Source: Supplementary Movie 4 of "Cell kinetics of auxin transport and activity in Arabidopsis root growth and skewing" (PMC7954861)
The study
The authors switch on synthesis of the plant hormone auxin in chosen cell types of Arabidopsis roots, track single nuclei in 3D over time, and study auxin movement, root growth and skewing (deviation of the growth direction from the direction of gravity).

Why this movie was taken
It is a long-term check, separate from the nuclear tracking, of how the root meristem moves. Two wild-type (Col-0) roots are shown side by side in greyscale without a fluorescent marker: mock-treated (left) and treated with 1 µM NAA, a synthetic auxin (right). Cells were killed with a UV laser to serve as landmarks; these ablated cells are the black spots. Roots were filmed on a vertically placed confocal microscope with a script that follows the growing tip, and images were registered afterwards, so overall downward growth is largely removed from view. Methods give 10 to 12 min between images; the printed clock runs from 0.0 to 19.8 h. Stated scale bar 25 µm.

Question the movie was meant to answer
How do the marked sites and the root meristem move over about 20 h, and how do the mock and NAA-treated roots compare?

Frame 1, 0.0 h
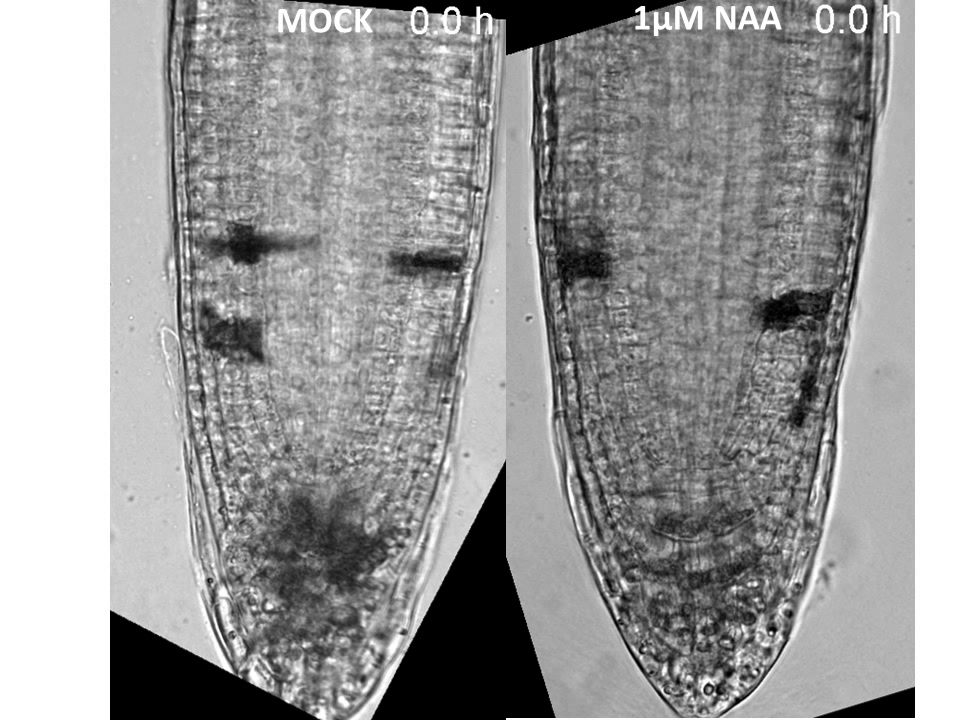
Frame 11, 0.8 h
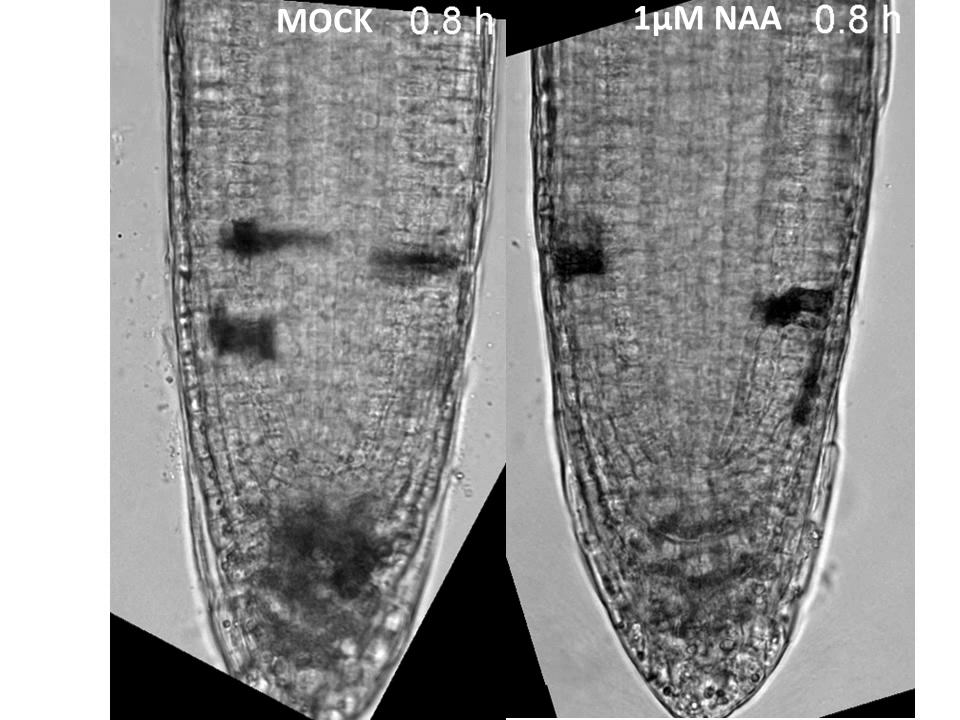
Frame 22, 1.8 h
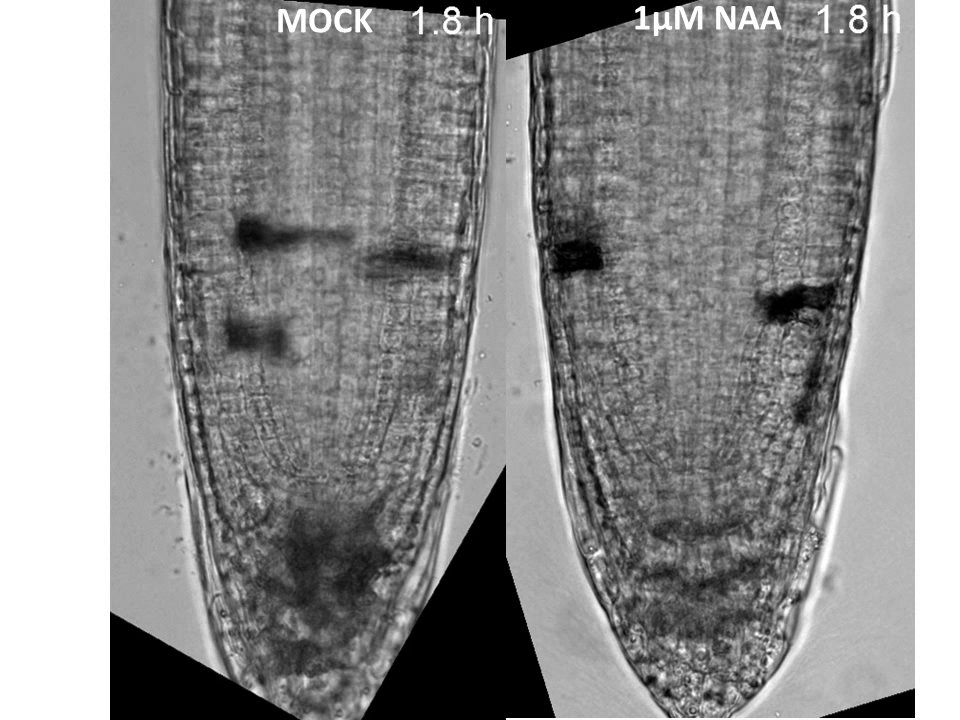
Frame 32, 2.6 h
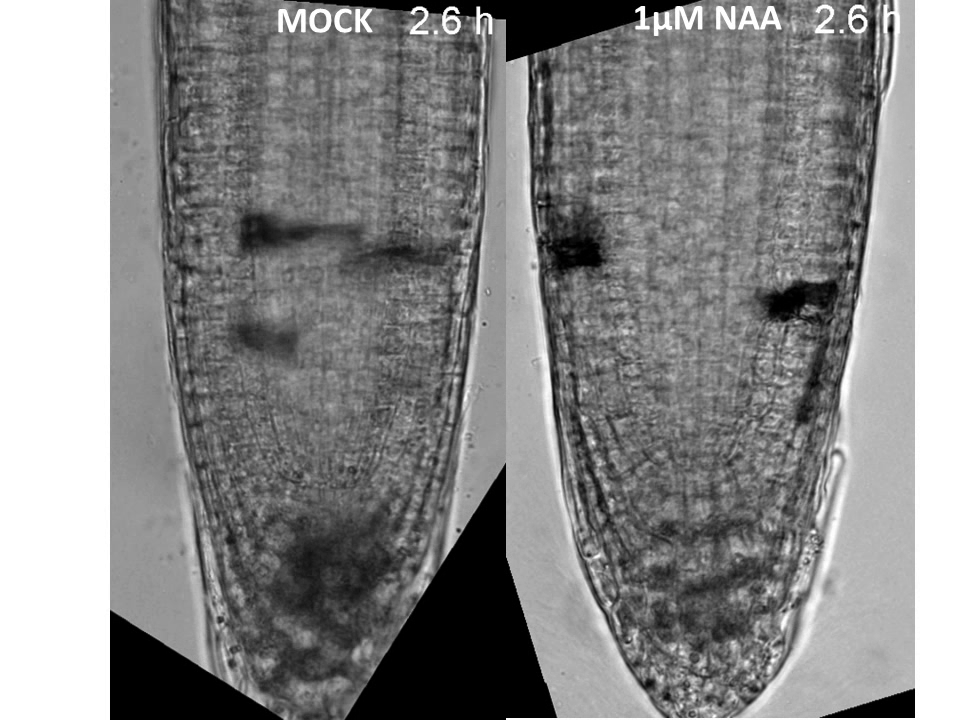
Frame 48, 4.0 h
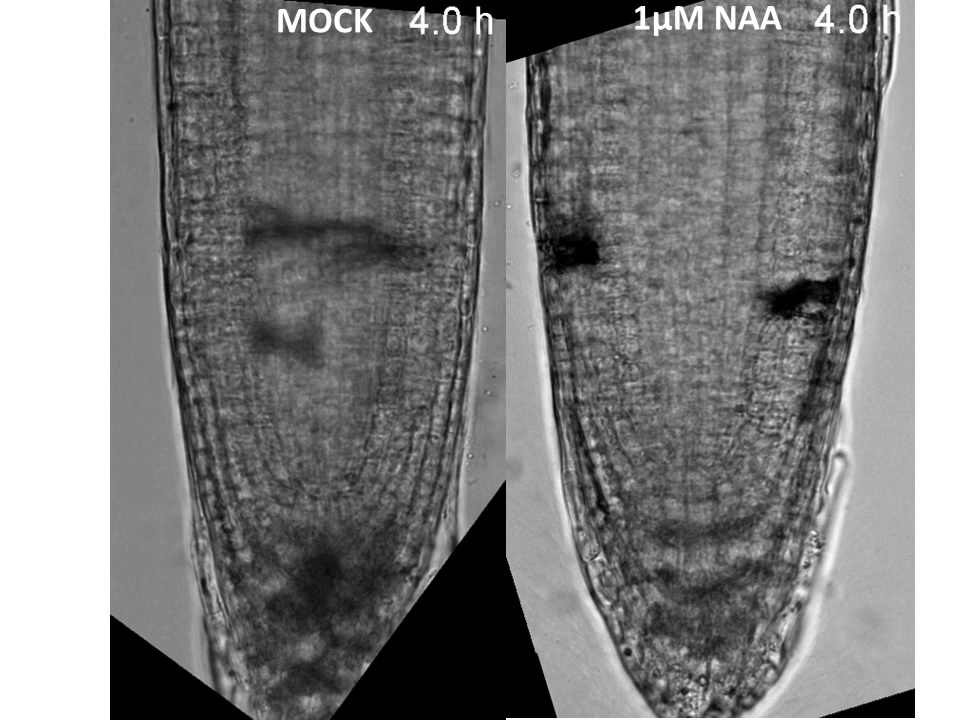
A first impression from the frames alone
The registration borders record the mock tip's changing direction, so skewing may be partly recoverable. The notes say registration removes direction, but the black corners of the mock panel are edges of the raw image. They rotate smoothly over time. By eye they are about 28 degrees off the panel axes at 0.0 h, about 35 at 4.0 to 4.4 h, about 31 at 6.6 h, the low twenties near 9.6 h, about 13 at 11.8 h and only a few degrees from 14.4 h on. If registration aligned the tip, the raw tip first pointed obliquely, swung slightly further away, then returned by some 30 degrees toward the raw image's long axis and held there. On a vertical stage that axis may be gravity, which would make this a gravitropic return or part of a circumnutation swing. Late in the movie the root also leans several degrees within the registered view, so part of the direction change was not removed and must be added.

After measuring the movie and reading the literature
Image borders preserve a growing root's swing
In this one movie, the slanted black edges left by image alignment show that the untreated root tip swung about 12 degrees further off axis over 4.6 hours and then came back about 33 degrees by 16 hours; whether this was ordinary waving or a turn toward gravity cannot be decided from the files.

The cause of this swing could not be tested: gravity direction in the raw image, stage coordinates and holder angle are not available, and a curvature test meant to show bending was inconclusive. What follows about cause is inference.

A root tip that is tracked and then rotated into register loses its heading. The first reader noticed that the black corners of the mock panel are raw image edges and so keep a record of it. That is correct for this one root. Two perpendicular edges agree within about 0.3 degrees: 27 degrees at the start, 36.5 at 4.6 h, then a fall to zero near 15.4 h. The root also leans progressively inside the panel, from -2 to about +5 degrees. The sum, in which registration error cancels, runs from 25 to 37 and back to about 5 degrees. The NAA root beside it stays at 17 degrees, within a degree or so.

One part needs correction. A second wedge of about 4.6 degrees belongs to a separate canvas step; it sits still until frame 222 and then shifts. The slant seen late is this wedge. The informative edge leaves the view near frame 199, so a long 'hold' is not shown.

The biology is probably ordinary. Both other mock roots, in Movies 5 and 7, also change direction, in images that were not rotated. Out-and-back movement is seen in 2 of 3 mock roots: Movie 4, and Movie 5 (-8 to +13 to -3 degrees in 10 h). The Movie 7 mock only swings one way, by about 35 degrees, and after about 7 h its tip is out of view. No tip in view completes a second cycle. Waving or circumnutation is therefore favoured only modestly, because the first 4.6 h go away from the image axis; gravitropic recovery remains a serious rival. Three measurable treated roots changed by about 1, 5 and a few degrees; the fourth could not be measured. They hardly advance, so the contrast may reflect growth arrest.

The paper says these movies show skewing that auxin stops and names the registration tools. Supplementary Fig. 6 prints only 0-3.6 h; Supplementary Figs. 7 and 8 and Fig. 2 give no tip direction. Root waving is well described elsewhere (PMC11579438).

What remains is methodological: a rotation-registered movie can be partly un-rotated from its borders. A weak lead is that the root's roll did not reverse with its heading, though it paused around that time, in a single root.

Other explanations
1. Gravitropic recovery from oblique mounting. For: ends about 5 deg from the raw axis, plausibly vertical on this stage; Movie 7 mock also starts oblique and turns toward vertical. Against: 4.6 h of movement away first; Movies 5 and 7 pass the image vertical; gravity direction is not stated. 0.35, and it can coexist with waving.
2. Registration drift or crop artefact. Against: border plus separately measured outline still changes by 33 deg, drift accounts for about 7 deg; the NAA panel is flat. The second canvas step is static through frame 222. 0.03.
3. Sample or chamber rotated in its holder, which has a rotating inset. For: no metadata; bending not independently shown; no usable fixed landmark in the medium. Against: smooth, two-directional course; direction changes in 2 of 2 other mocks. 0.08.
4. Projection of a curved, rolling root. For: roll is simultaneous and slows around the reversal. Against: no measured curvature. 0.04.

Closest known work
Nearest opened: PMC11579438 (passages). Arabidopsis root angle every 10 min; waving in both directions before steady skew, tied to circumnutation and cell file rotation. Same: direction swings of growing Col-0 roots. Differs: 70 deg agar plates, phosphate, low magnification. Left as new: only the angle trace of this root, and reading it from registration borders.
PMC7954861 (source, opened): same movie, qualitative skewing claim, no trace.
PMC5498147 (opened, passages): TipTracker vertical confocal; coordinates can rebuild trajectories; tip angle measured after gravistimulation. Differs: no use of registration borders.
PMC3533921 (opened, passages): commentary; waving and skewing occur without gravity, and transport inhibitors block waving. Differs: no tip tracking.
PMC10983651 (search result only): oscillating root tips in hydroponics.
Searches: checks.

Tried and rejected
Texture outline of Movie 4 failed on the left wall; replaced by a dynamic-programming outline, which failed at frame 226. Late border fits of '2.6 deg' were the static wedge, discarded. Upper-versus-lower midline curvature: within noise, no consistent sign (differences -2.6 to +2.4, SD 0.8-2.5), so it does not support bending. Agar specks: no trackable fixed landmark found (inspection only). Re-measuring Movies 5/7 with the distal 0.3, 0.5 and 0.8 of the outline: the mock courses hold, but late mock frames are shank, and the WOX5 E2 tip fit is unusable (-23 to +10 deg) because of shed cells. My first draft called the Movie 5 mock an oscillation with a 10-h period and the Movie 4 roll steady; both were too strong and are withdrawn. The wedge is static only to frame 222.

